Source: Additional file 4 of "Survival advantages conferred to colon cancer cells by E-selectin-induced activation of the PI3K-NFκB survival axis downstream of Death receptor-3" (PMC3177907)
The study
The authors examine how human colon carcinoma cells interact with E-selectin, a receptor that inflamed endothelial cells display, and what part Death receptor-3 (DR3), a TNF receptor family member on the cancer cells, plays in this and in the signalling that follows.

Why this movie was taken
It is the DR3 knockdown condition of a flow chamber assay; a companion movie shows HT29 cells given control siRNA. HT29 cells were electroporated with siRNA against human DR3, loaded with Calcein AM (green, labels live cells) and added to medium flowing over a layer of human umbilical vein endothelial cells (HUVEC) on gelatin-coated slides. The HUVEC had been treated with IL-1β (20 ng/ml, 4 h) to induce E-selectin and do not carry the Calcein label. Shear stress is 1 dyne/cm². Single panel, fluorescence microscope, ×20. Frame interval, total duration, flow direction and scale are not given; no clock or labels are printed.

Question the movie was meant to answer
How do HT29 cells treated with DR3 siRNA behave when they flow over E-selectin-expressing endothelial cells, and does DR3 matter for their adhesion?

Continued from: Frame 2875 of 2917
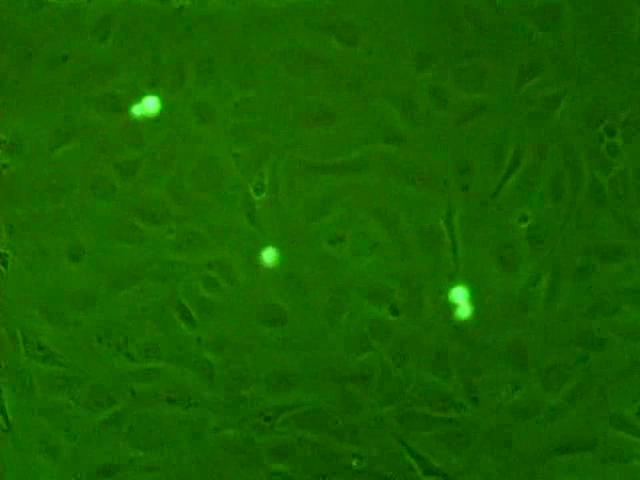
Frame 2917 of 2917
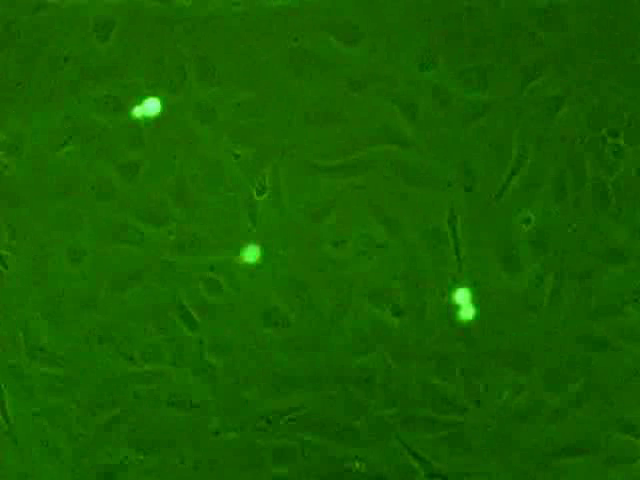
E-selectin, with any supporting adhesion molecules, has caught the fast newcomer into slow rolling without arresting it. Against the two anchored groups, the bright cell creeps about one diameter downstream, slows to a near standstill, then creeps again, as expected when a few short-lived bonds break and re-form. An uncaught cell streaks past upstream during the pause, so local bonding explains it better than stopped flow.

The roller bulges on its downstream side, and a faint line grows from that side only, as in an earlier roller. This could be escaping Calcein from a damaged cell or a membrane strand; rolling neutrophils at high shear throw such slings ahead of them (PMC4928115), but this is not shown for HT29 here. The held groups neither slip, turn nor spread.

The movie thus ends with DR3-siRNA HT29 cells still able to tether, roll and hold. DR3 is not absolutely required for these, unless residual receptor suffices; whether its loss reduces their frequency or strength needs counts against the control.

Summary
IL-1β-activated HUVEC display E-selectin, whose rapidly forming and breaking bonds can catch HT29 cells from flow. From other work, these bonds use sialylated, fucosylated ligands. DR3-siRNA cells showed three behaviours throughout. Some held firmly: seven cells or clusters, including a touching pair, stayed put through frames 1–409, with no detachment seen. Others rolled in stop-and-go steps, and streaked cells passed uncaught, one crossing half the field in five frames. The field shifted slightly around frames 406–436, travelled across the monolayer from about 616 to 2071, and changed abruptly near 2140, so changing counts (for example seven to three by frame 1009, eight at 1267) reflect place, not capture or release. Within single stretches (around 1050–1285, 1477, 1510–1580, 2083, 2136), held cells and rollers coexisted; rollers often changed pace independently, suggesting local bond turnover, though some slowed together. In the steady late view (2143–2917), two anchored groups persisted, one roller braked, surged and left, and another tethered, let go, was recaught and was creeping at the end. Held cells stayed round. Frame numbers are the only times available.

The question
Alone, this movie answers partly: DR3-siRNA HT29 cells still tether, roll and hold on E-selectin-expressing HUVEC. Newcomers tether around frames 36–66, 206, 481, 2311 and 2786, but many others pass uncaught. DR3 is therefore not absolutely required, unless residual receptor suffices. The companion movies add the missing comparison. With control siRNA, about 50 cells per view are attached or rolling, many in clusters; here there are about 15 at the start and about five in a typical view. An irrelevant antibody leaves about 39 per view and a DR3-blocking antibody about 16. Both DR3 treatments thus go with sparser adhesion, as expected if DR3 supports attachment to E-selectin-bearing endothelium. This is one movie per condition, with unknown time since flow began, unmeasured cell input and unshown knockdown level, so the size of the effect is uncertain. Repeated counts per cell delivered and E-selectin blockade are needed, since other adhesion molecules may contribute.

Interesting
1. Rollers change pace out of step, and some let go, travel about eleven or twelve diameters in ten frames and are braked again on open monolayer (51–61, 2851–2861). This could mean patchy E-selectin or few bonds per cell. Moderately sure, since frame timing may be uneven. Test: map E-selectin by live staining along tracks, with fixed frame intervals.

2. Touching pairs and a cell with a smaller attached body hold without turning, while single cells roll past (1285, 2143–2917). Doublets may share load over more bonds, or cells may collect beside held ones. Yet two touching cells separated near 1051–1071, and a small cell rolled around a held one near 1490, so contact alone does not anchor. An advantage over single cells is uncertain because single cells also hold. Test: compare detachment of doublets and single cells as shear rises.

3. Some dim, ring-like cells roll while others stay fixed (1447–2143), and two late rollers grew a faint line on the downstream side (about 2500 and 2900). They may mix HT29 cells low in Calcein, perhaps leaking it after electroporation, with endothelial cells; the line could instead be a membrane strand. Fairly sure the ring-like cells are mixed; the cause is a guess, and focus and uneven illumination contribute. Test: add a viability dye and an endothelial marker such as CD31.

